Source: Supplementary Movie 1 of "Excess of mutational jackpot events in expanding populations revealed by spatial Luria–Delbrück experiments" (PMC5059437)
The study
The authors ask how large mutant clones become, and how they are arranged, in microbial populations that grow as colonies on a surface compared with well-mixed cultures. They use population sequencing of E. coli, fluorescence imaging of budding yeast, and simulations.

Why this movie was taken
To follow marked clones over time in a growing colony. The cells are S. cerevisiae (W303 strain JRY10643), which switch at random, by Cre-loxP recombination, from red to green fluorescence at about 0.0016 per cell division. The switch is heritable and irreversible, so it stands in for a mutation. In the paper's figure colours, unswitched (RFP) cells are purple and switched (GFP) cells are yellow; the movie appears to use the same colours. Single cells were put on YPD agar plates and grown overnight in a stage-top incubator; one colony was then imaged from above every 30 min in both channels on a Zeiss AxioZoom microscope. Single panel; no clock or scale bar is visible in the two frames seen. Whether brightness can be compared between frames is not stated.

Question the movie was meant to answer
Where and when do switched cells appear in a growing colony, and what becomes of their descendants?

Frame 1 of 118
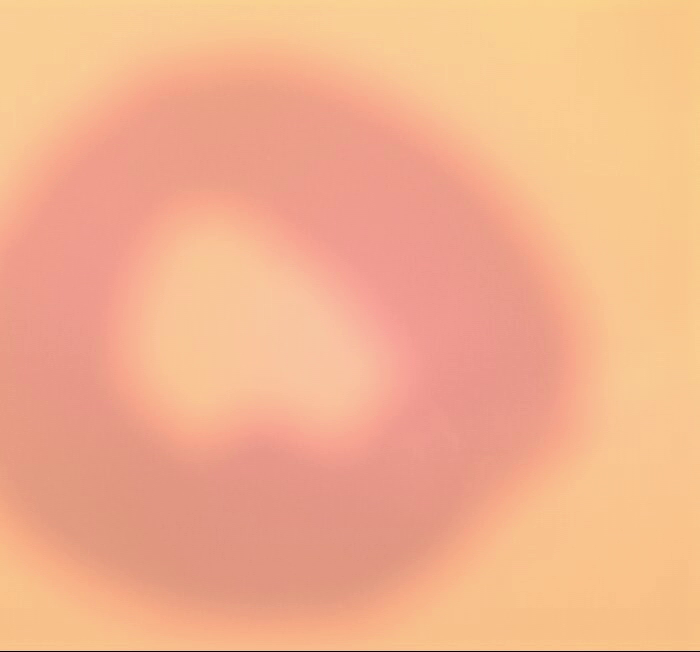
A budding yeast colony is founded by one cell and kept together because the cells are non-motile and each bud stays beside its mother. At roughly one division in 600, Cre recombines the loxP sites and a cell changes permanently from RFP to GFP. All its descendants inherit the change, so a GFP patch marks one clone. The switched cell appears only after GFP has accumulated and the old RFP has been diluted by division.

In other yeast populations fed from one side, cells use up glucose on its way in, so those nearest the supply keep dividing while deeper cells slow or stop (PMC6624017). If the same holds on agar, a switched cell at the front can leave many descendants, whereas one overtaken by the front stays in a small clone. The movie tests how far position and timing set clone size.

No colony can be recognised in this frame. The founder probably is, or has produced, too few cells to stand out from the bright agar background. The diffuse, RFP-tinted ring around a lobed pale centre is more likely uneven agar fluorescence or illumination than yeast, because it has no sharp edge and its centre matches the surrounding agar in signal. The pale centre is therefore not evidence of a GFP clone, and no switch can be seen yet.

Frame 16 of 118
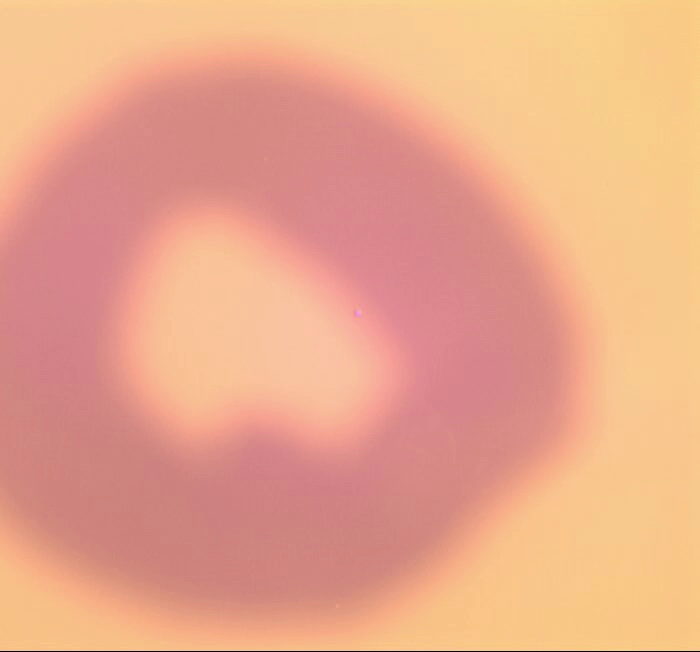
The founder cell's lineage has become dense enough to detect: a tiny RFP-tinted speck, faintly visible from about 5 h and clearer now, lies beside the lobed pale area, where nothing could be seen at the start. It has strengthened over the last 2 h, so it is probably a microcolony still carrying the unswitched allele. Budding yeast on rich agar typically divides about every 90 to 120 min, so the roughly 7 h elapsed would turn one cell into some 10 to 30. At 0.0016 switches per division, such a group has only a few percent chance of containing a switched cell, consistent with no visible GFP. Debris remains possible until the speck clearly grows.

Both the ring and the lobed centre keep their outlines over the same hours. Several doublings should have enlarged a growing colony, so neither is likely to be yeast. The ring's gradual deepening with flicker is better read as background or display scaling than rising RFP expression.

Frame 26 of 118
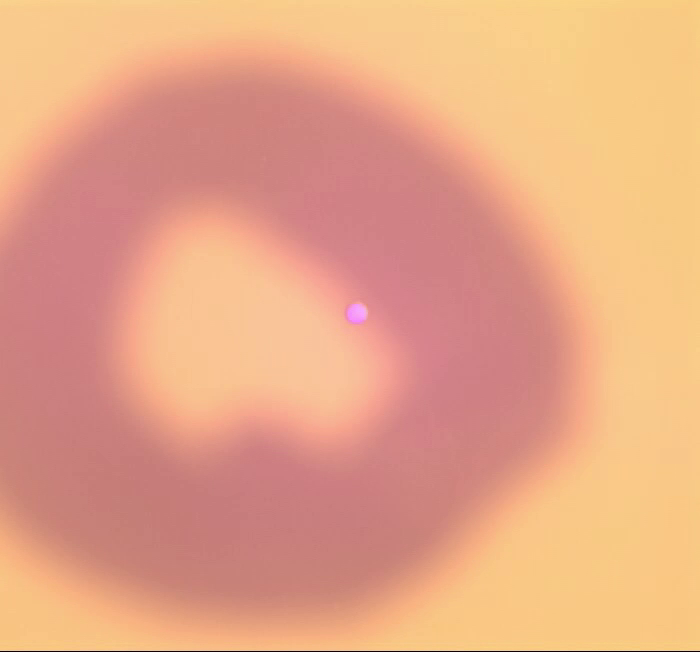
The RFP-marked lineage is growing exponentially, and steady growth from a fixed point into a round patch now rules out debris: this is the colony. Its diameter rises about 2.5- to 3-fold in 5 h, with more than half the gain in the second half. That acceleration suggests that most cells, not just those at the rim, are still dividing. If the colony is mainly spreading flat, the area gives about three doublings at roughly 100 min each, typical of budding yeast on rich agar; if it is also mounding up, division is faster. Its roundness fits non-motile cells pushing outward evenly.

By my earlier rough count, it may now hold a few hundred cells, so the expected number of switches is still only around one or less. No GFP clone is resolved. The slightly paler side has been there since the speck appeared, so channel misalignment is likelier than a clone. Any switched cell may be too rare, or its GFP too new, to see.

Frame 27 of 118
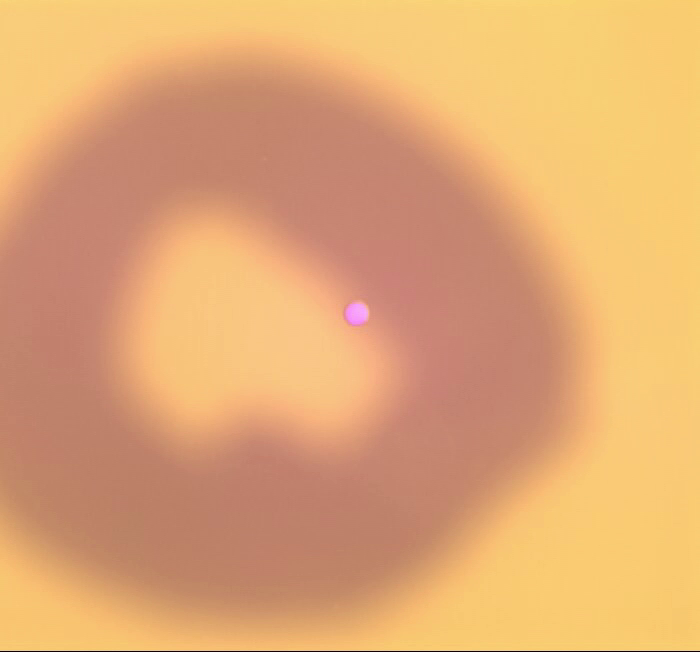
The colony keeps growing roughly exponentially as RFP-marked, unswitched cells bud in place. In 30 min its diameter rises by about 10 to 15%, so its area grows by about a quarter to a third. That is close to the 23% expected from a 100-min doubling time, though one interval is too short to show that division has sped up. The patch stays round and centred on the same spot, as expected if non-motile cells push outward evenly and nutrients do not yet limit one side.

No GFP clone is visible. The slightly paler side has faded to a faint rim. A heritable switch should instead leave a patch that persists or expands, so this further favours channel misalignment over a clone.

The agar and ring both lose RFP tint while their outlines stay put. A change across the whole field is more likely display scaling or background than cells changing expression, so I would not read the colony's stronger contrast as more RFP per cell.

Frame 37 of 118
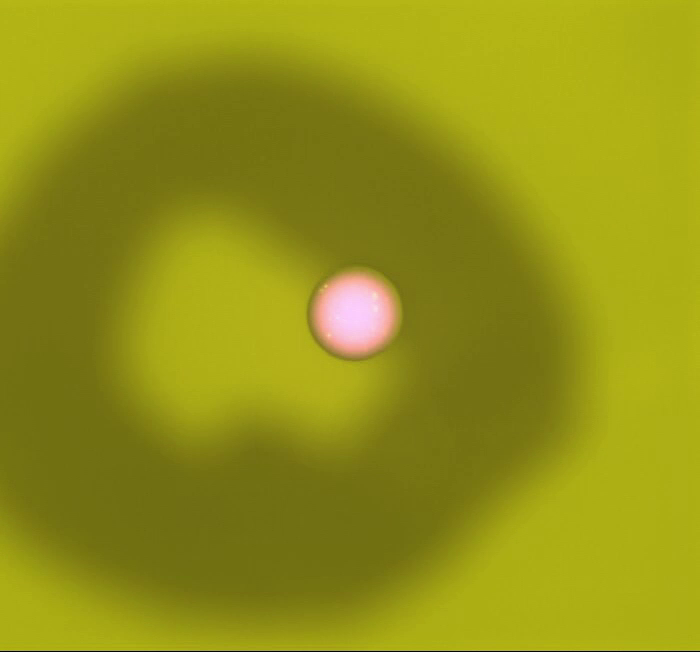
The colony is still in near-exponential growth, and the first switched clones are probably appearing in it. Its diameter rises about 3.7-fold in 5 h, so its area doubles roughly every 80 min. That is already fast for budding yeast and suggests that most cells, not just those at the rim, are dividing. The relative growth rate may dip slightly at the end, too little to show nutrient limitation.

Several tiny GFP-rich specks now stand out, some near the edge and others further in, with a hint of one or two an hour earlier. By my rough count the colony holds several thousand cells, so several switches are expected. Their scatter favours independent events. Each speck may be a small clone that switched some divisions ago and has only now accumulated enough GFP; surface glints remain possible until they persist or spread.

The broad pale centre brightens smoothly, probably because the colony is thicker there, rather than being one clone.

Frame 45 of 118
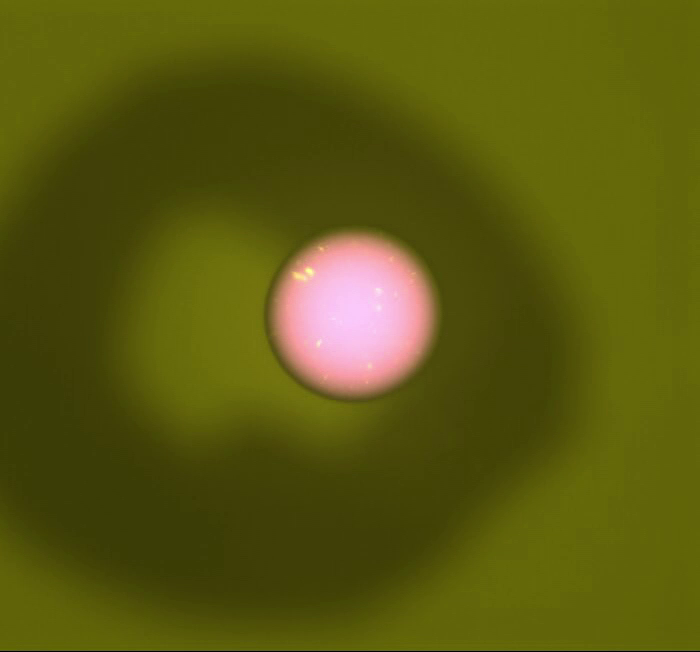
The colony is leaving exponential growth, and its expansion is now probably driven mainly by cells near the rim. Its diameter rises about 1.85-fold in 4 h by nearly equal steps, so area doubling slows to roughly 135 min. Steady radial advance is what a growing outer band of fixed width produces; interior cells may still divide and pile upward, which this view would miss.

The GFP specks persist and move with the colony, so they are clones rather than glints. The two midway to the edge shift outward only slightly and stay small, whereas the pair nearest the edge moves well outward and enlarges most. Position therefore already affects clone fate. Even that pair falls behind the front, so inheriting the switch near the edge does not guarantee staying there. The pair could be one clone split by unswitched neighbours, or two events.

Several new specks appear in the outer zone, some just behind the rim. They probably come from later switches there, seen once GFP has accumulated.

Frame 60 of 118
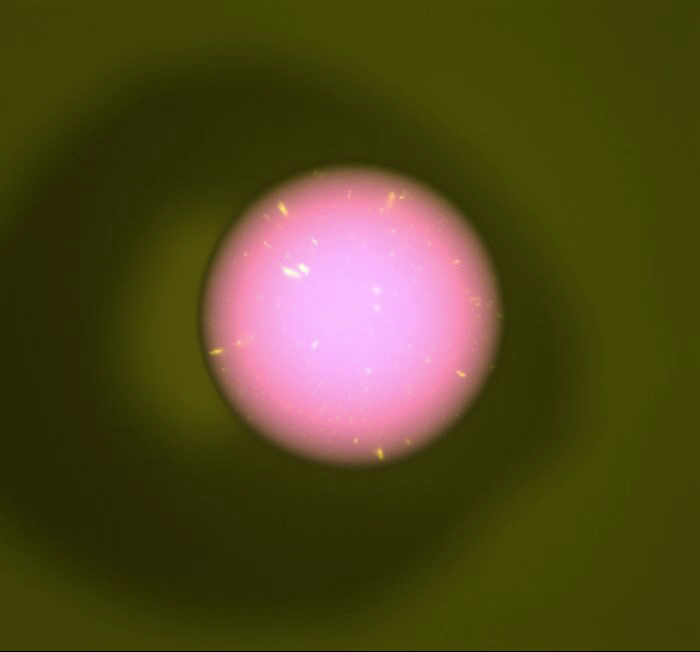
The colony now expands at nearly constant radial speed, about 1.75-fold wider in 7.5 h, because lateral growth is confined to a narrow rim. Area doubling slows to roughly 280 min without requiring slower division there. The GFP clones act as tracers: inner specks hardly move, and the large pair, about a quarter of the radius behind the edge at the start, shifts outward only about a tenth as far as the front. It shows little further enlargement in this view, though cells could still pile upward. Nutrient depletion and crowding behind the rim are likely reasons.

Several clones first seen near the rim lengthen into short radial streaks. Front cells are probably pushed outward while leaving siblings behind. Some streaks still reach near the edge, but others are being overtaken, as expected if chance displacement by unswitched neighbours costs a lineage its place. Many faint specks stay tiny; they probably switched late or behind the front.

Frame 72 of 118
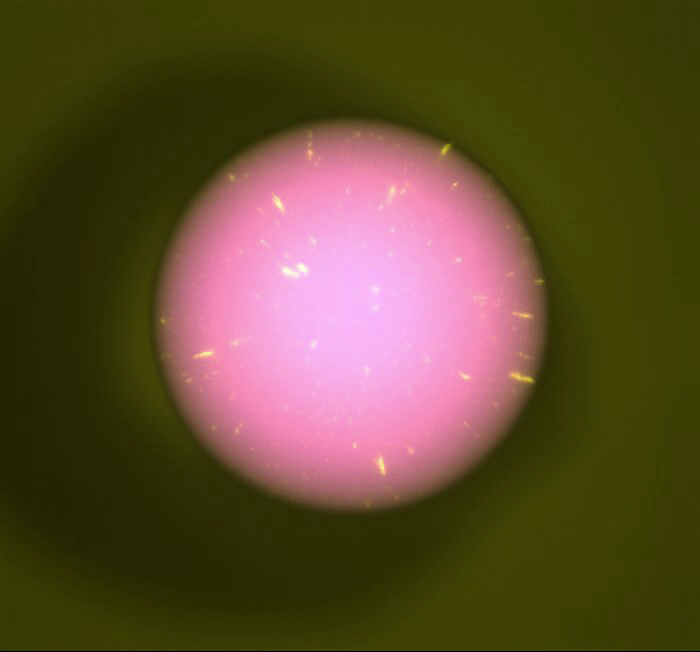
The colony front keeps advancing, but about 15% more slowly than in the previous interval, although a narrow rim of dividing cells still drives its spread. In 6 h its diameter rises about 1.3-fold, so area doubling slows to roughly 7.5 h; most of that slowing is geometric, and the rest may mean that rim cells are dividing more slowly or the dividing rim is thinner.

The switched clones show how front places are lost. The streaks that reached the edge on the left and bottom move outward only about a third as far as the front, and more slowly in the second half, so both are now well inside. This is probably loss of front position by chance, as unswitched neighbours take over the rim, leaving an elongated GFP trail. Older inner clones, including the large pair, barely move.

Meanwhile, new GFP clones emerge at the rim. On the right, two grow from faint edge specks into radial streaks: one still nearly reaches the edge, while the other is starting to trail. At the upper right, a faint speck appears right at the rim about 4 h ago, rides outward with the front and brightens into a short edge clone, as expected when a recently switched lineage accumulates GFP while dividing there. Most specks stay tiny, so few switches yield visibly large clones.

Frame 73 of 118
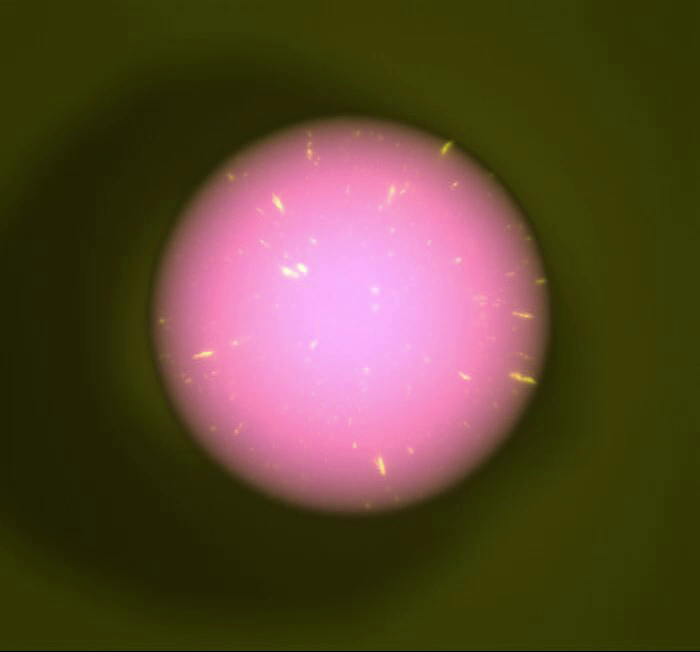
The colony front advances slightly, still carried by cells at the rim while the interior stays put. The diameter grows by only about 1 to 1.5% in 30 min, a little less than the recent average, but one interval cannot show whether the front is slowing.

The GFP clones show where the growth is. The large inner pair and the overtaken streaks on the left and bottom keep their position and length. At the edge, the upper-right clone and the lower of the two right-hand streaks shift their outer tips outward by about as much as the front, while the lower streak's inner end stays fixed. That fits a few switched cells at the front, budding and being pushed outward while leaving siblings behind. The other right-hand streak barely moves, so its lineage has probably lost the front to unswitched neighbours. Small specks right at the left and right edges also move outward, so they may still be riding the front. No new clone is clearly visible.

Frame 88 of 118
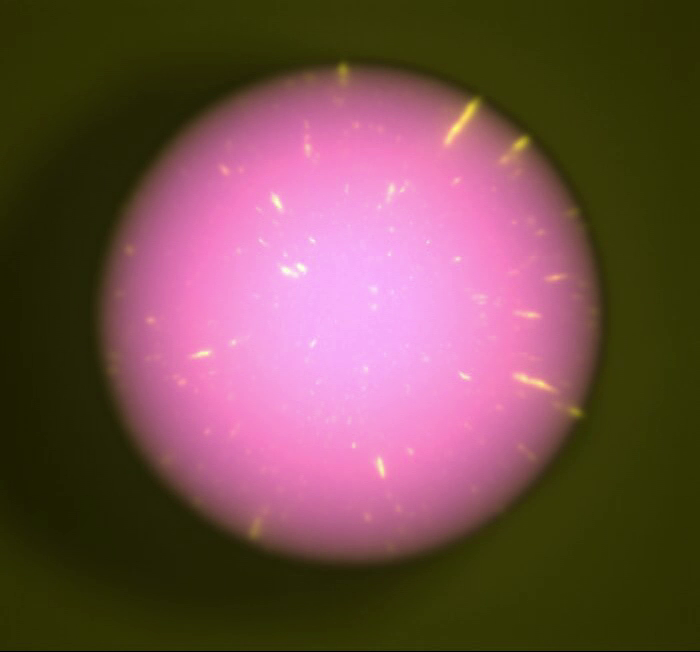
The colony front still advances, fed by a narrow band of dividing rim cells, but about a tenth more slowly than in the 6 h before frame 73. Its diameter rises about 1.26-fold in 7.5 h, so area doubling slows to roughly 11 h, while the large inner GFP pair stays put.

The upper-right clone is now the clearest winner. Its outer tip keeps pace with the front while its inner end hardly moves, so it lengthens three- to four-fold, as expected if switched cells hold the rim and leave siblings behind. A second clone beside it grows from a faint edge speck into another such streak. GFP clones also emerge at the top and lower-left rim, probably from recent switches. Rim defocus makes their width unreliable.

The lower-right streak falls behind, its tip thinning as it leaves the edge. A GFP patch now at the edge beyond it began about 6 h ago as a faint spot at the rim, beside rather than at the streak's tip, while that tip was still close to the edge. Its low signal at first and later brightening fit a separate, recent switch still accumulating GFP, though a few cells split off from the same lineage remain possible. The small left and right edge specks that I thought might be riding the front have now been overtaken.

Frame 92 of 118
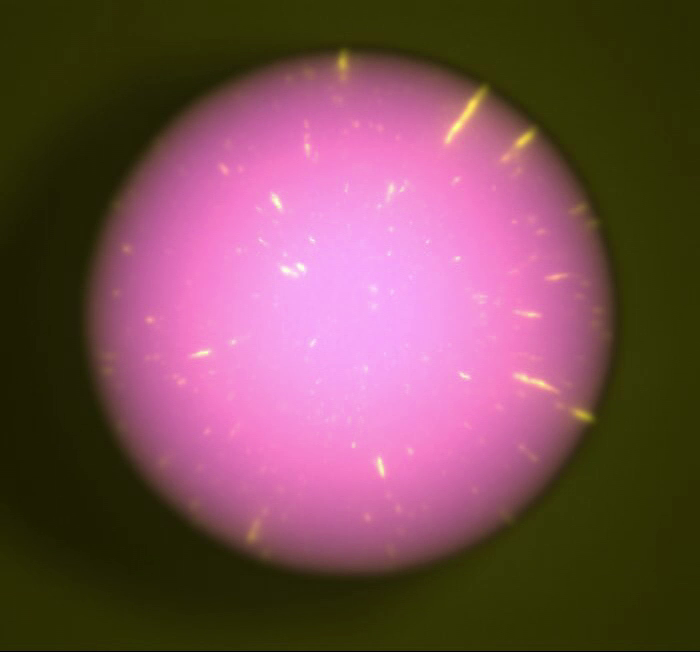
The rim cells still drive nearly all the colony's spread, and the competition for places there is sorting the GFP clones. The diameter grows by about 5% in 2 h, close to the earlier radial speed, while the interior clones stay put.

Three GFP clones hold the front fully. The upper-right clone extends its outer tip as far as the rim advances while its inner end stays fixed, so it lengthens by about a quarter. The top clone also keeps pace. The lower-right edge patch lengthens from a spot into a short streak, while the older streak behind it barely moves. Its growth shows dividing switched cells at the rim, but a shared lineage remains unproven.

The upper-right clone's neighbour also lengthens, but its tip covers only about four-fifths of the front's advance and tapers, so its switched cells may be starting to lose the rim. The lower-left clone moves outward only about a third to a half as far as the front, so unswitched neighbours are probably displacing it. Faint specks become visible at the right and lower-right rim, probably young clones whose GFP has only recently accumulated.

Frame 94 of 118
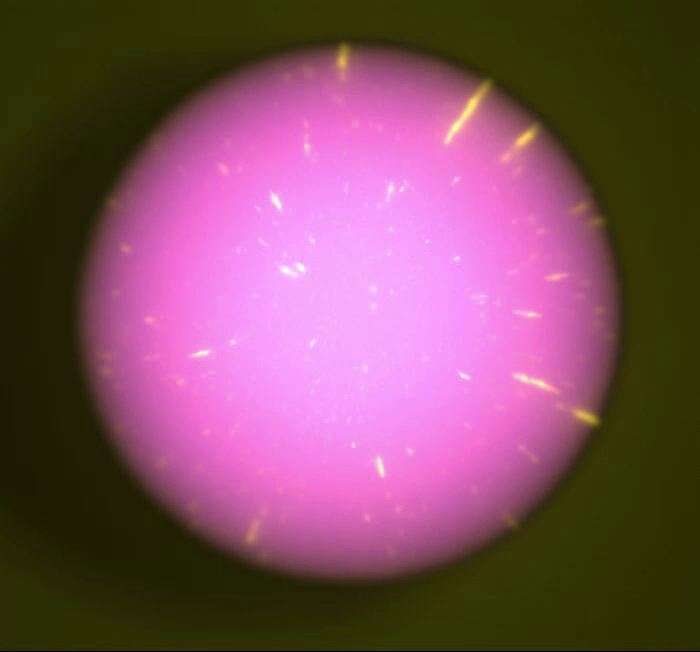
The colony keeps spreading through its rim cells: its diameter grows by about 2 to 2.5% in an hour, the recent radial pace, while the large inner GFP pair and older streaks stay fixed. In the upper-right clone and the top clone, the outer tips advance about as far as the edge while the inner ends stay put, as expected when switched cells bud at the rim and leave siblings behind. The lower-right edge patch also extends outward nearly as far. The upper-right clone's neighbour manages only about two thirds of the front's advance, and its tip is thin and faint, so few switched cells probably remain at the edge there.

The lower-left clone shifts only about a third as far as the front, which supports its being overtaken by unswitched neighbours. The young lower-right clone, previously a faint speck, now looks like a short streak and nearly keeps pace, so its lineage may have gained a place at the front. The paired right-edge specks move outward too, the outer one more.

GFP-channel signal dips and recovers across both colony and cell-free agar within the hour, too uniformly and quickly to be a change in expression.

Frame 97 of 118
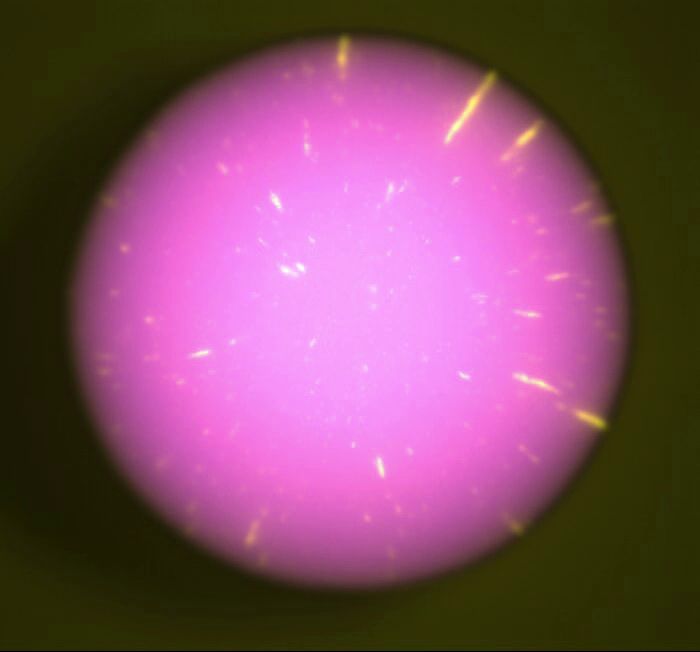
The colony is still spreading by growth at its rim. Its diameter rises about 3.5% in 1.5 h, the recent radial pace, and the large inner GFP pair and older streaks stay fixed.

The upper-right clone and the lower-right edge patch extend outward as far as the front, and the top clone nearly so. The upper-right streak lengthens by about a tenth while its inner end stays put, so switched cells still occupy the edge there. Its neighbour advances less than half as far as the front, so unswitched cells are now taking over the rim ahead of it.

A clear change is in the paired right-edge clones. The outer one stretches from a speck into a faint radial streak that reaches the edge, while the inner one moves only about a third as far as the front. They began almost side by side, so a small difference in distance from the edge or chance jostling probably separates their fates. The young lower-right clone keeps pace. The lower-left clone drops further behind, and a left-edge speck lags too. A very faint speck may be emerging just above the right-hand pair.

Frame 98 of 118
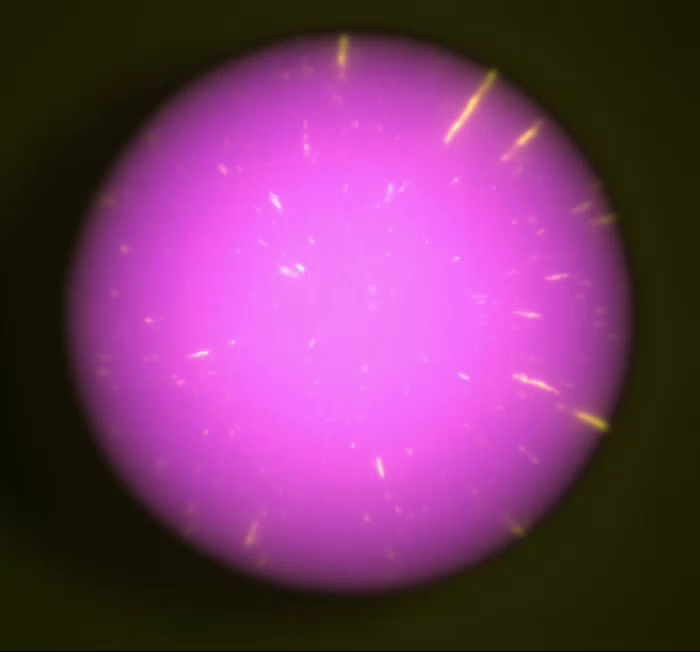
The colony adds only a thin increment of new cells at its rim. Its diameter grows by about 1% in 30 min, close to the recent radial pace, while the large inner GFP pair and the overtaken streaks keep their positions and shapes. Lateral growth therefore remains confined to the edge, although the interior could still be thickening unseen.

The outer tips of the upper-right clone, the lower-right edge patch and the outer right-edge streak move outward slightly with the front, so these switched lineages still appear to hold places there. Each step is too small to rank the clones. The very faint speck just above the right-hand pair is still present and slightly farther out, which makes a young clone at the front more likely.

GFP-channel signal drops over both agar and colony, hiding some faint inner specks. Because the cell-free agar dims too, this is probably illumination or display scaling, not clones dying or switched cells losing GFP.

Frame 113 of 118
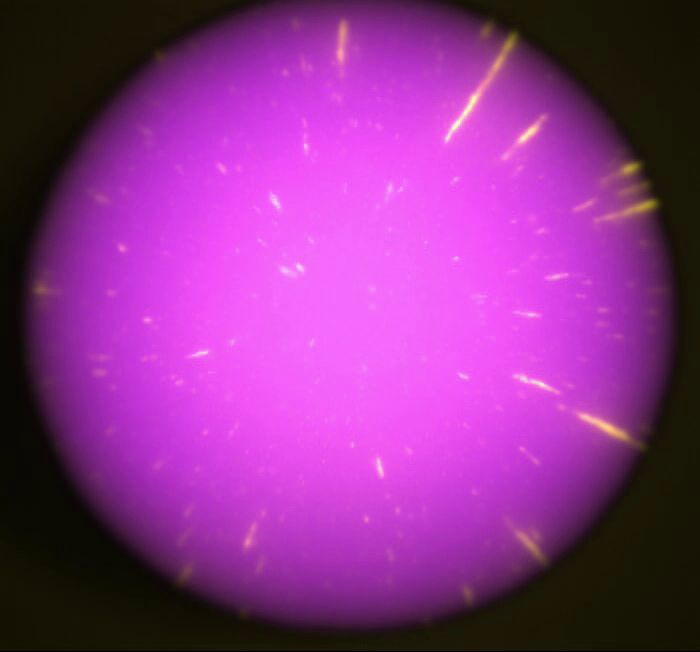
The colony still spreads by growth at its rim, but the top GFP lineage loses its place there and the upper-right clone's neighbour, already trailing, almost stops. The diameter rises about 15% in 7.5 h; radial advance is slightly slower than before. The neighbour advances only about a fifth as far as the front or less and the top clone about a third, leaving both tips behind unswitched cells. Nothing suggests that these lineages grow poorly, so chance displacement probably explains the loss.

The upper-right clone keeps pace and lengthens about 1.5-fold. The lower-right edge patch also reaches the edge, though its tip is thin and faint, perhaps because few switched cells remain there. The outer right-edge clone lengthens into a clear streak while its inner partner stops. The very faint speck above them becomes a conspicuous edge clone, confirming a young lineage, with another streak emerging between them.

New GFP clones also appear at the left and bottom rims and beside the upper-right tip, probably from recent switches; the left one already starts to trail.

